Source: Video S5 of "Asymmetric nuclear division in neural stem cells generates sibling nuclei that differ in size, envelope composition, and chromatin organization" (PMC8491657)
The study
The authors use live imaging, electron microscopy and RNAi to ask how the nuclear compartment is divided when fly larval neural stem cells (neuroblasts) undergo their asymmetric division.

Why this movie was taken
To follow the nuclear lamina through division. The neuroblast expresses LamDm0::GFP, a tagged form of the B-type lamin, and Cherry::Jupiter, a microtubule and spindle marker. No RNAi or drug is mentioned. Left panel: LamDm0::GFP alone, in white. Right panel: merge, LamDm0::GFP green and Cherry::Jupiter red. Other labelled cells surround the central one; the caption does not identify them, or say whether this is intact brain or culture. Live spinning-disc imaging; single plane or projection is not stated. Clock relative to anaphase onset (time 0), printed from -00:24:23 to 00:20:32, read as about -24 to +20.5 min; 36 frames, so roughly 77 s apart if evenly spaced. The colour bar marked "Time" is not explained. Scale bar 5 µm.

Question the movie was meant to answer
Where is LamDm0 before, during and after division, and does its level or distribution change?

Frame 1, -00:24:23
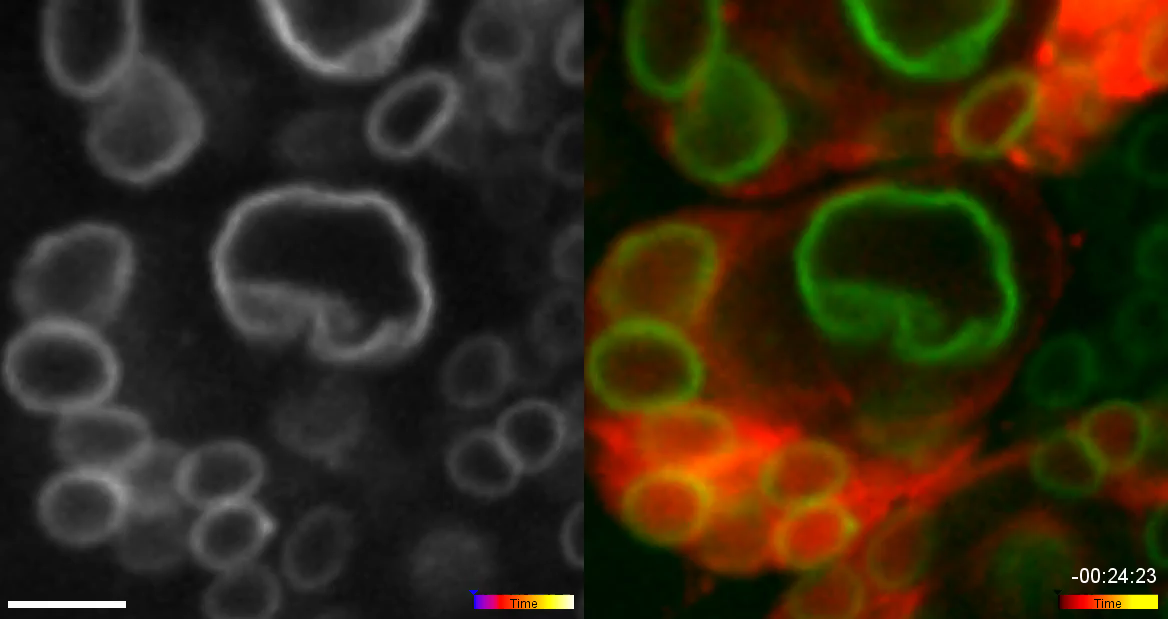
A Drosophila larval neuroblast is a stem cell that divides unequally, renewing itself as a large cell and budding off a small ganglion mother cell whose progeny become neurons or glia. Its nucleus is lined by a lamina of B-type lamin, LamDm0, a filament meshwork under the inner nuclear membrane that supports the envelope and anchors chromatin. In many animal cells, mitotic kinases such as CDK1 phosphorylate lamins and dissolve this meshwork so that the spindle can reach the chromosomes. Fly cells often keep part of the envelope around the spindle, so how long the lamina lasts, and how it is rebuilt in two unequal daughters, is what the tagged lamin can test.

About 24 min before anaphase, the neuroblast is in interphase or at most early prophase. LamDm0 forms a continuous rim around a nucleus about 9 µm wide, with little inside, and Jupiter is weak in the cytoplasm, excluded from the nucleus and not organised into a spindle. The lamina folds inward on one side, toward a cluster of small, Jupiter-rich cells, probably earlier progeny. Microtubules or a centrosome may indent it there, but neither is resolved. The neighbours' intact laminae offer a reference for later changes in level.

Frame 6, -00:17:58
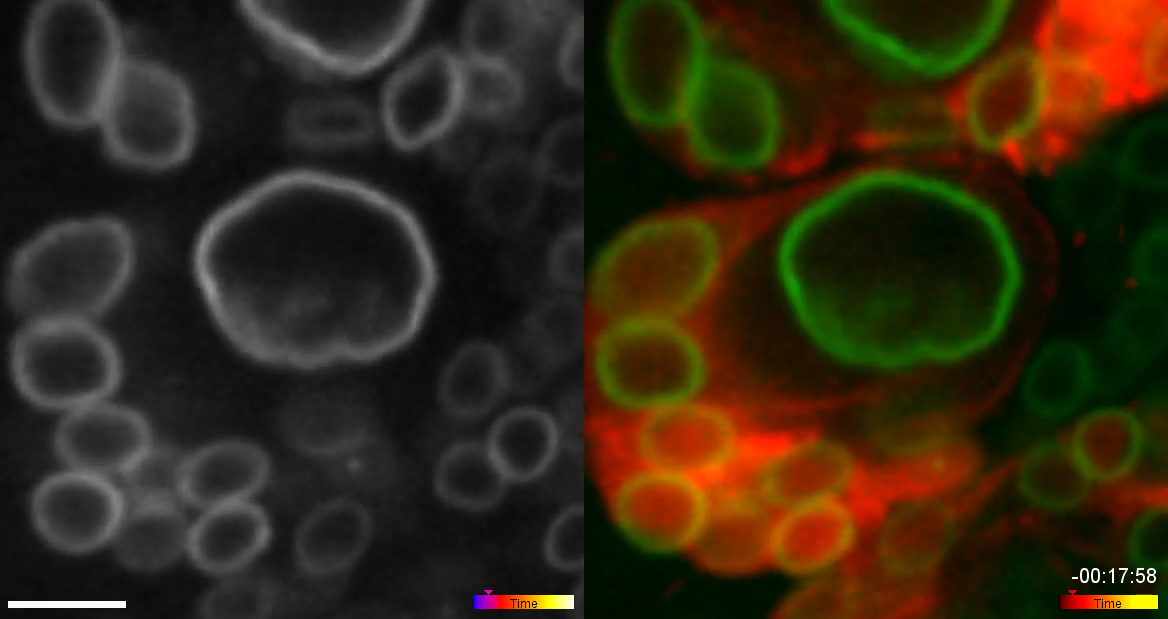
The neuroblast's lamina is still intact and flexible, and the nucleus is filling out inside it. The deep fold facing the small cells flattens within about a minute. A shallower concavity then returns around -20:30 and fades again, leaving a smooth, nearly oval rim by -18 min. Such quick reversals argue against a fixed indentation and suggest a slack lamina yielding to shifting forces, perhaps from microtubules or nuclear pressure. The nucleus now spans about 10 µm instead of 9, consistent with swelling before mitosis that takes up the slack, although rotation or a change of focal plane could contribute.

LamDm0 remains a continuous rim with no clear loss of intensity. The hazy signal inside its lower part is probably lamina seen obliquely, rather than released lamin. Jupiter stays excluded from the nucleus and forms no spindle, so lamina disassembly and nuclear entry of microtubules have not visibly begun.

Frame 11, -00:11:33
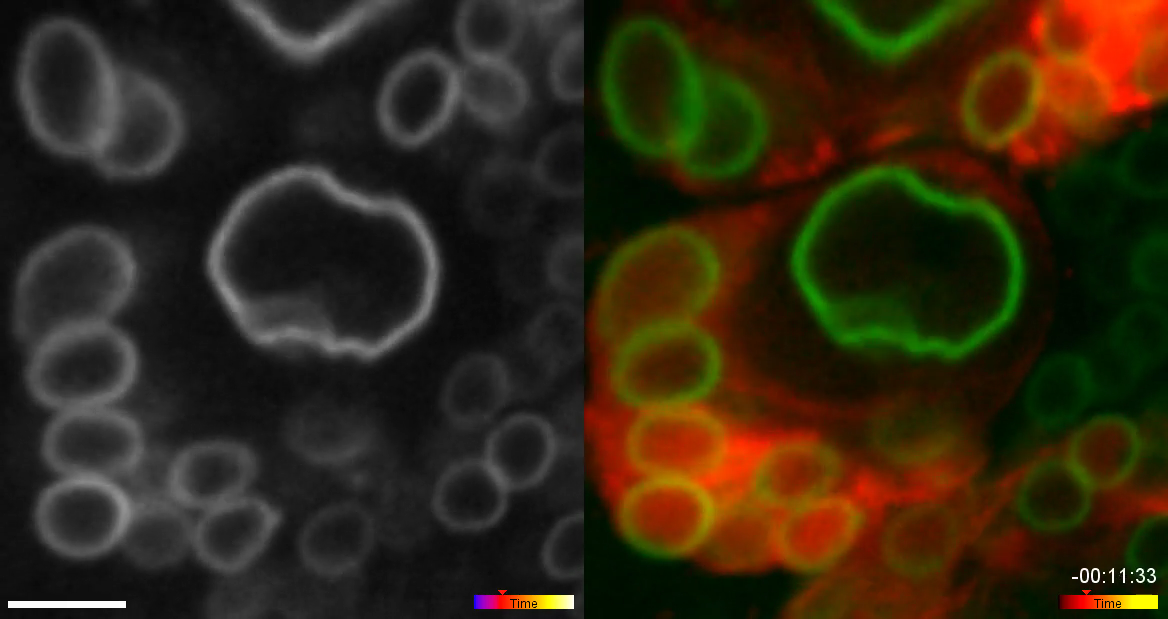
The neuroblast's lamina is still a closed but pliable shell, pushed in and released within one or two minutes. A deep fold returns on the side facing the small cells at -16:41 and is gone by -15:24. At -14:07 a new shelf forms there, together with a sharp notch on another side, and both relax by -12:50, leaving shallow dents on two sides. Because dents appear at separate sites, a single fixed centrosome is unlikely to explain them all. Shifting microtubule or cytoplasmic forces are plausible, but no aster is resolved. The small neighbouring nuclei stay mostly oval, so larger nuclei may simply carry slacker envelopes.

The haze fills the space between fold and outer contour, supporting obliquely viewed lamina over released lamin. Renewed folding, with width still about 10 µm, weakens my earlier idea that swelling had taken up the slack. The cell may be in prophase, but LamDm0 has not clearly dimmed and Jupiter remains excluded from the nucleus, so the barrier appears to hold.

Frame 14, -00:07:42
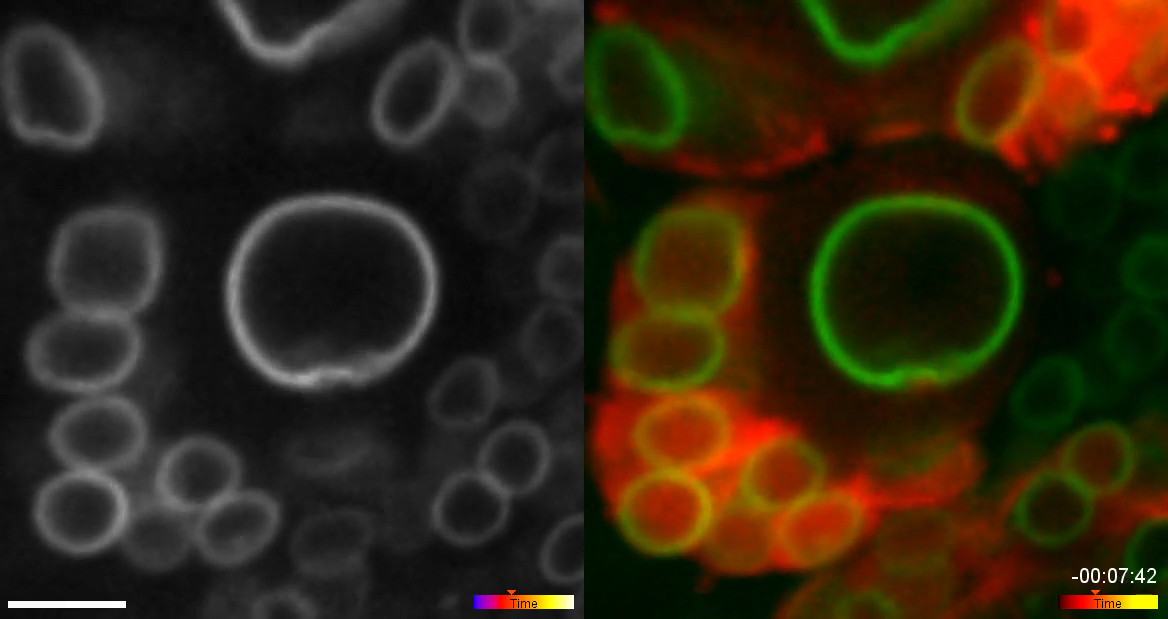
The neuroblast is probably in prophase: the cell and its nucleus round up together, its interphase microtubules thin out, and new ones begin to gather against the closed lamina. The lamina is sharply notched on the side facing the small cells at -10:16, flattens there by -8:59, and is smooth and almost round by -7:42. Its width falls from nearly 10 to about 9 µm with little change in height or section area, so this looks more like rounding than swelling. Meanwhile Jupiter along the cell edge next to the nucleus drops by about half between -10:16 and -7:42 and the cell loses its pear shape, as expected when the interphase array is dismantled and the cortex stiffens for mitosis. Release from those microtubules could let the nucleus round, although rising tension is also possible.

A small Jupiter patch appears outside the lamina from -8:59 and sits in the last shallow dent at -7:42. It is probably a maturing centrosome pressing on the envelope, which revives that explanation for this late dent, though not for the earlier scattered ones; a broader Jupiter cap lies against the opposite side. LamDm0 remains continuous without dimming. Jupiter does not yet clearly enter the nucleus, but a microtubule-bound reporter is a coarse test of whether the barrier still holds.

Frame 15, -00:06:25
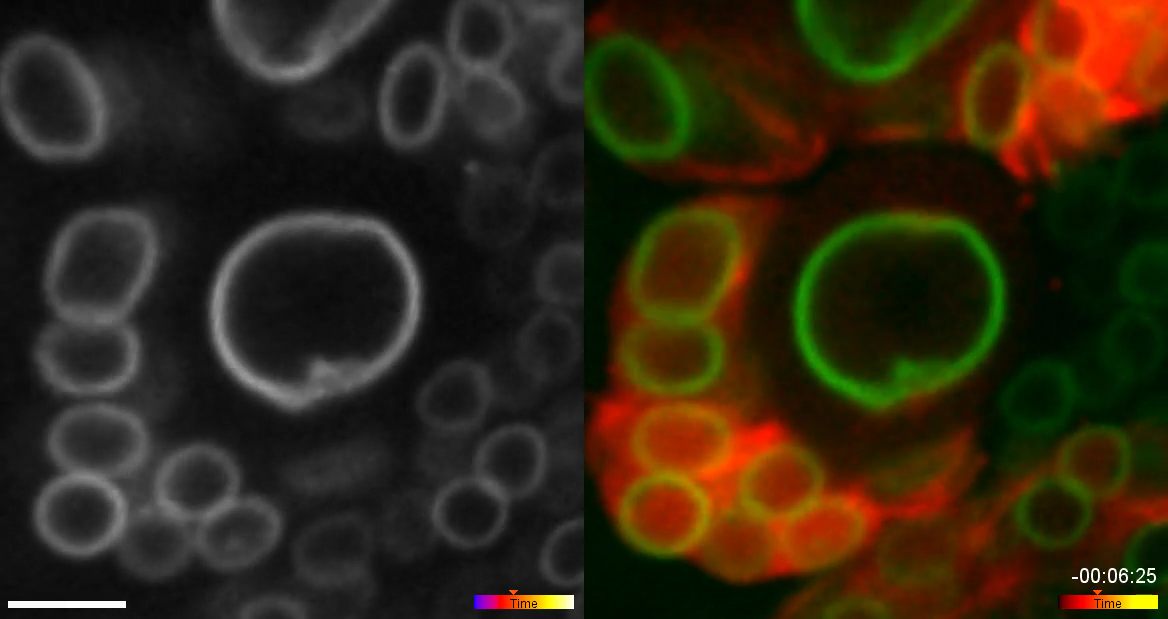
The neuroblast's two centrosomes probably now face each other across the nucleus, setting up the spindle axis while the lamina is still closed. Jupiter gathers in two elongated patches of similar brightness, one against the side facing the small cells and one against the opposite side, although neither is resolved as an aster. At the first site the shallow dent has become a sharp inward fold about 1 µm deep, with a wedge of LamDm0 that is probably obliquely viewed lamina; at the other the lamina is flattened. Deformation at both patches fits centrosomal microtubules pressing or pulling on the envelope.

Nuclear width stays near 9 µm and LamDm0 does not dim, so the lamina itself is not breaking down. Jupiter inside the nucleus has crept up to about the cytoplasmic level, except in one dark body that is probably the nucleolus. The rise is small, but it may mean that the envelope is starting to leak before the lamina changes. The large neighbouring nucleus has now rounded too, which weakens the idea that rounding was specific to this cell; slight tissue movement or refocusing may contribute.

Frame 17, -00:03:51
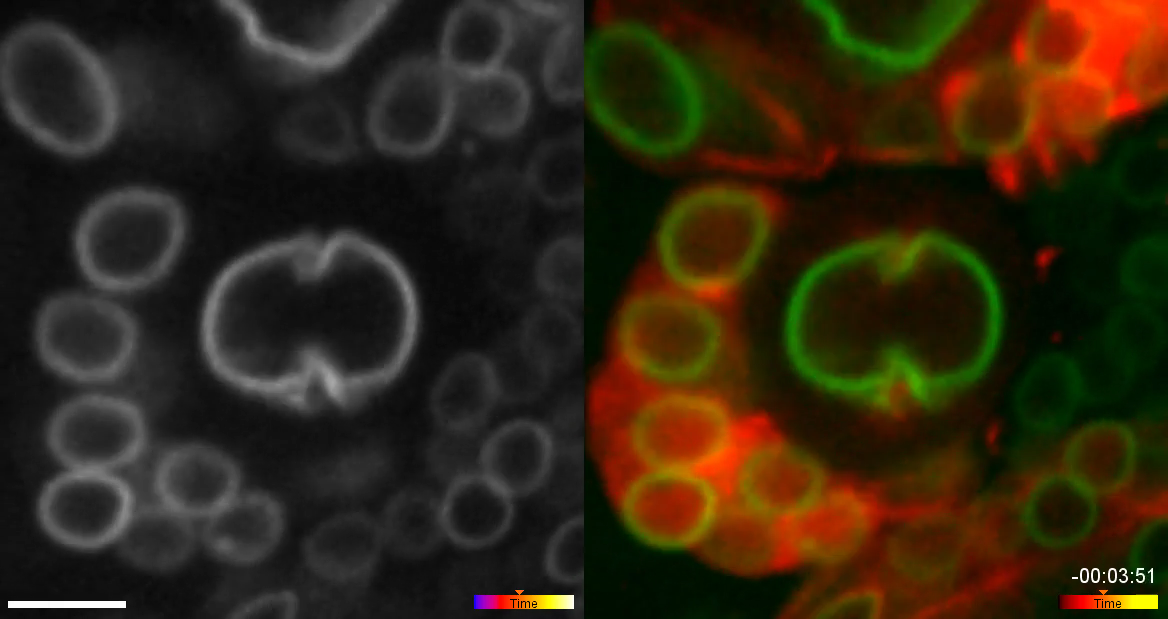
The neuroblast is probably passing from late prophase into prometaphase: its nuclear barrier becomes leaky while the lamina is still bright, and its two centrosomes press into opposite sides of the nucleus. Jupiter inside the nucleus matches or exceeds the cytoplasm by -5:08 and is clearly brighter than it by -3:51, when the dark body, probably the nucleolus, has also gone. In a companion movie of another neuroblast from this study, a soluble nuclear protein drains out between about 9.5 and 6 min before anaphase, so loss of the barrier at this stage is plausible; nuclear pores may be opening rather than the lamina tearing.

The fold facing the small cells relaxes to a small notch at -5:08, then within 77 s the lamina buckles inward about 2 µm at both that site and the flattened side opposite. Jupiter concentrates in both folds, so a centrosome pair is now much better supported. Pushing by growing microtubules or dynein pulling on the envelope could produce this, but neither motor nor individual microtubules are visible. The pair predicts a spindle axis running toward the small cells. LamDm0 still lines the folds and the sides without clear dimming or an obvious gap, and no spindle fibres cross the nucleus yet.

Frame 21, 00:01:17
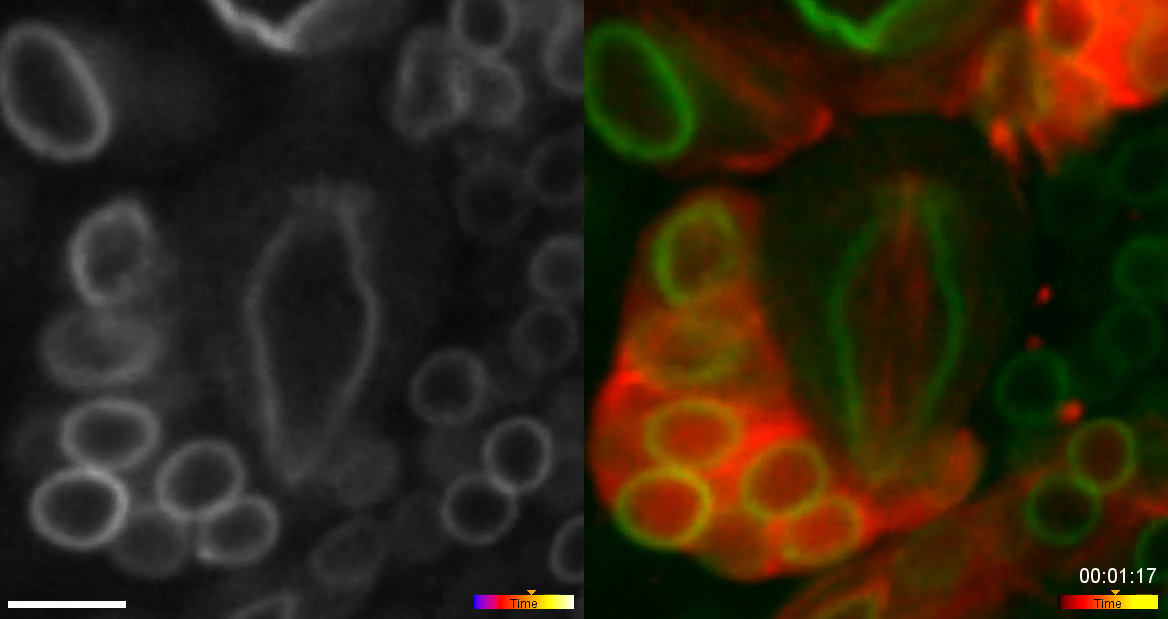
The neuroblast builds its spindle inside a lamina that is still standing, releases most of that lamin before anaphase, then stretches the remnant. At -2:34 Jupiter fibres already cross the nucleus while the rim has lost only about a tenth of its LamDm0, so microtubule entry precedes clear lamin loss. Entry was probably through the folded poles, as in fly spermatocytes, where this lamin disassembles only near the spindle poles [PMC5004606], though openings are not resolved here. The spindle forms along the axis predicted by the folds, which flatten as it grows.

By -1:17 the rim has fallen to about half its late-prophase level and by anaphase onset to about a third, as LamDm0 haze rises in the cytoplasm. Distant neighbours keep their brightness and the shell's perimeter has not grown, so this is release rather than bleaching or stretching, probably through mitotic phosphorylation. The remnant becomes diamond-shaped by anaphase onset, then elongates within 77 s to about 12 by 5.5 µm, frayed at the poles. Stretching can account for the smaller further dimming, to about a quarter. The persisting sides fit the semi-closed division described for larval neuroblasts. As the neuroblast lengthens, two small nuclei beside it shift and lose their crisp outlines, probably squeezed or moved out of focus, though early mitosis in them is possible.

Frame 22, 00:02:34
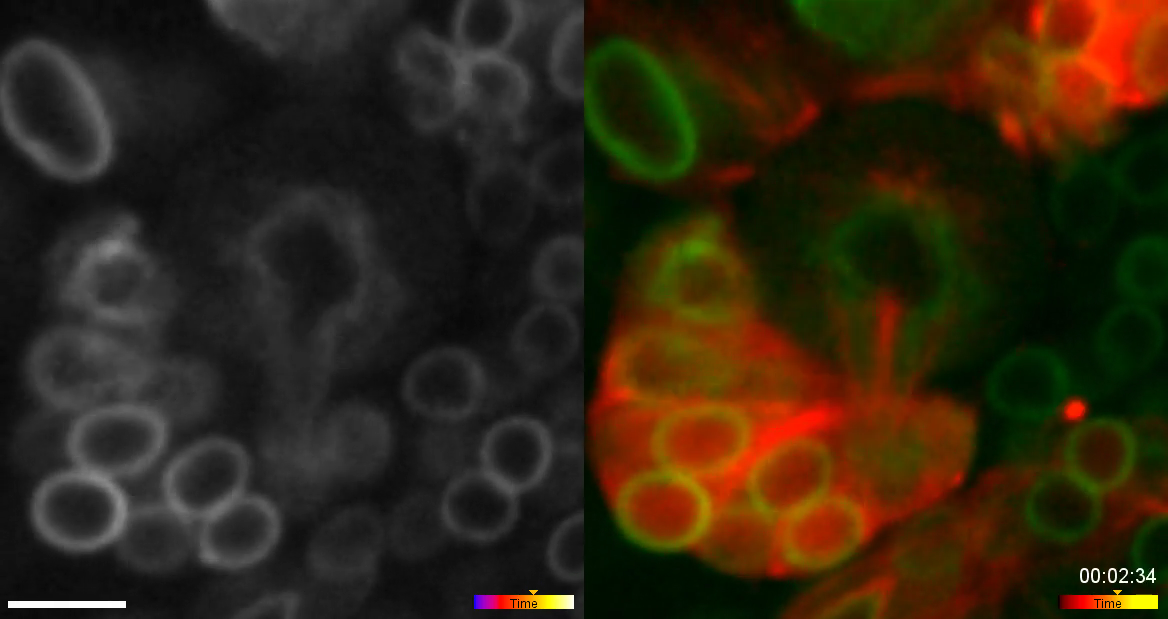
The neuroblast is in mid-to-late anaphase, and its spindle envelope is being remodelled unequally. The LamDm0 shell, nearly symmetric 77 s ago, is now keyhole-shaped: a bulb about 5 µm across in the large-cell half, narrowing to a neck of about 2 µm toward the small cells. Jupiter forms a thick bundle inside the neck, with fainter fibres alongside, so the interpolar microtubules have probably compacted into a central spindle placed off-centre toward the future small daughter. The bulb excludes both markers and probably holds the neuroblast's chromatin, which is unlabelled.

Microtubule bundling may draw the shell in at the neck, perhaps helped by early furrowing, though no furrow is resolved. LamDm0 is fainter and more diffuse along the shell, consistent with further release or loosening, but it still encloses the bulb, supporting semi-closed division. The large neighbouring nucleus is now cut obliquely, so a shift in tissue or focus may exaggerate the asymmetry and dimming. No ganglion mother cell nucleus is clearly distinguishable.

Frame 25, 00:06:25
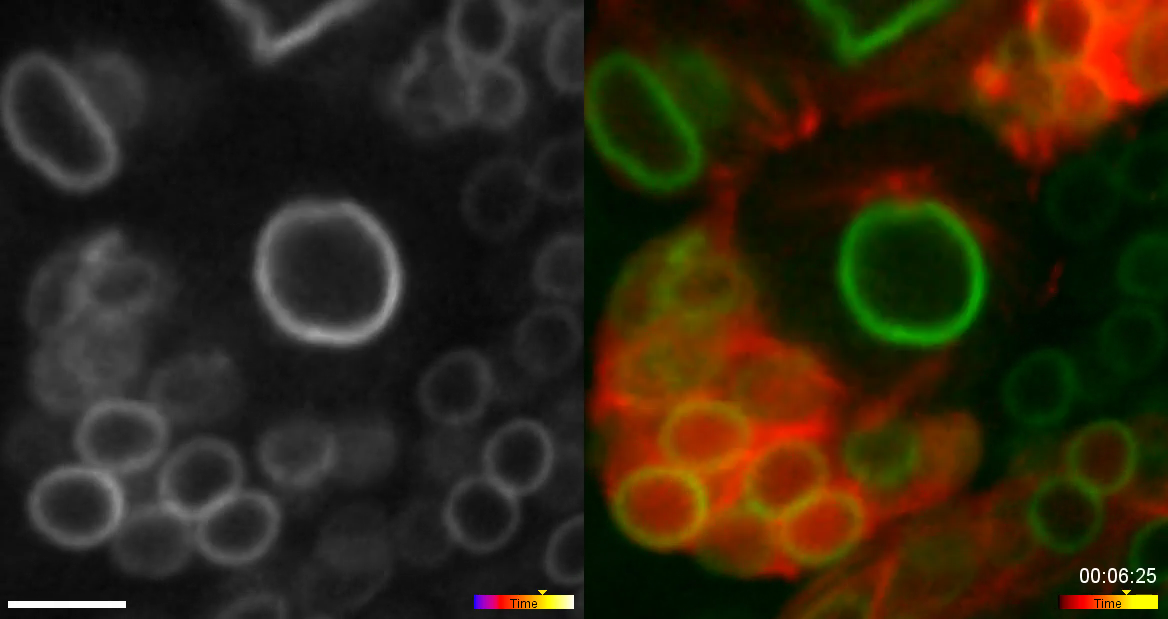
The neuroblast exits mitosis and rebuilds two unequal nuclei, with LamDm0 reassembling faster and more strongly on its own side. By 3:51 the lamina of the neck is gone. The bulb has become a small shell of about 4 by 5 µm, sharp on one side but still hazy on the other. By 5:08 it is a bright closed rim, and by 6:25 it is nearly round, over 6 µm across and as bright as before mitosis. The rim brightens while it lengthens and cytoplasmic haze fades, so lamin is being recruited, not just concentrated in a shrinking shell; dephosphorylation probably returns it, while nuclear import drives expansion.

At the far end of the central spindle, a LamDm0 patch is barely ring-shaped and about 2 µm wide at 3:51, then becomes a closed but hazy ring about 3 µm wide by 5:08, very probably the ganglion mother cell nucleus. It is dimmer, perhaps from less available lamin and membrane, or from lying partly out of focus. The central spindle narrows, tilts and fades, as expected in telophase, though abscission is not resolved. Jupiter fibres cap the neuroblast nucleus opposite its daughter, where a slight dent suggests its centrosome. Whether old shell was reused or replaced remains unclear.

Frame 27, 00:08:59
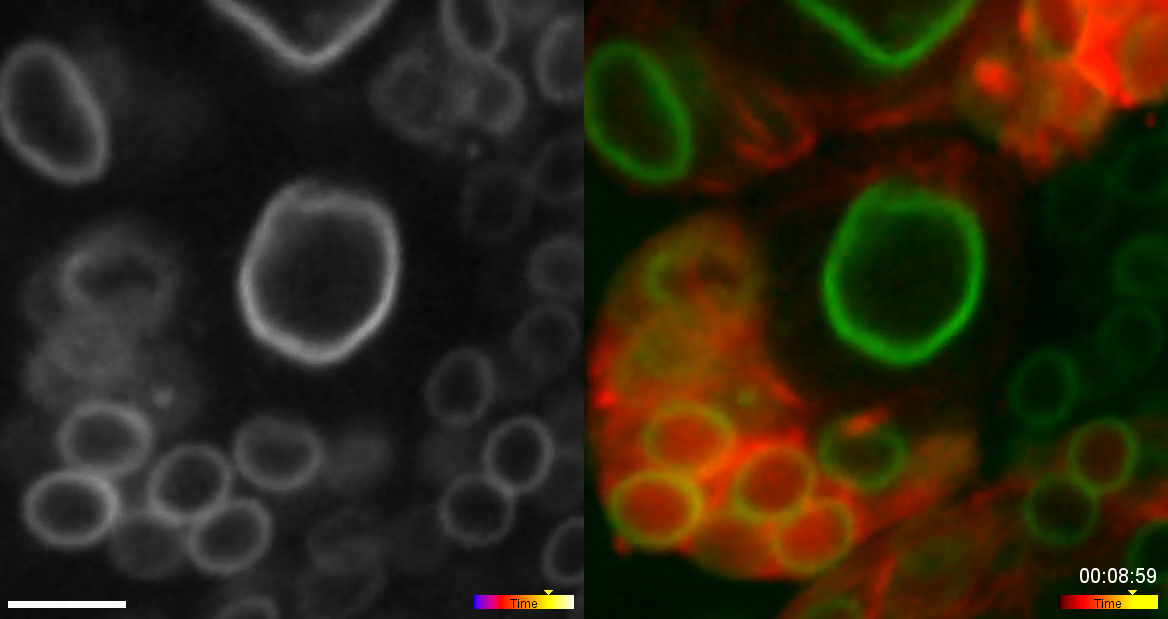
The neuroblast and its daughter are in late telophase or early G1, rebuilding nuclei at very different sizes. The neuroblast nucleus grows from about 6 µm across to roughly 7 by 8 µm, mainly along the division axis, within 2.5 min. LamDm0 stays a closed rim as it expands, so lamin and membrane are probably being added while nuclear import and chromatin decompaction drive swelling. A small fold forms at the pole opposite the daughter as the Jupiter cap there disperses, suggesting that growth is not even or that residual microtubules still press on the envelope.

The ganglion mother cell's LamDm0 ring widens only to about 3.5 µm, but becomes sharper and brighter, so its lamina probably assembles later; refocusing may contribute. The central spindle has shrunk to a short Jupiter bar against this nucleus, very probably the midbody. The nucleus is dented beside it, perhaps by the midbody, but whether abscission has occurred cannot be seen.

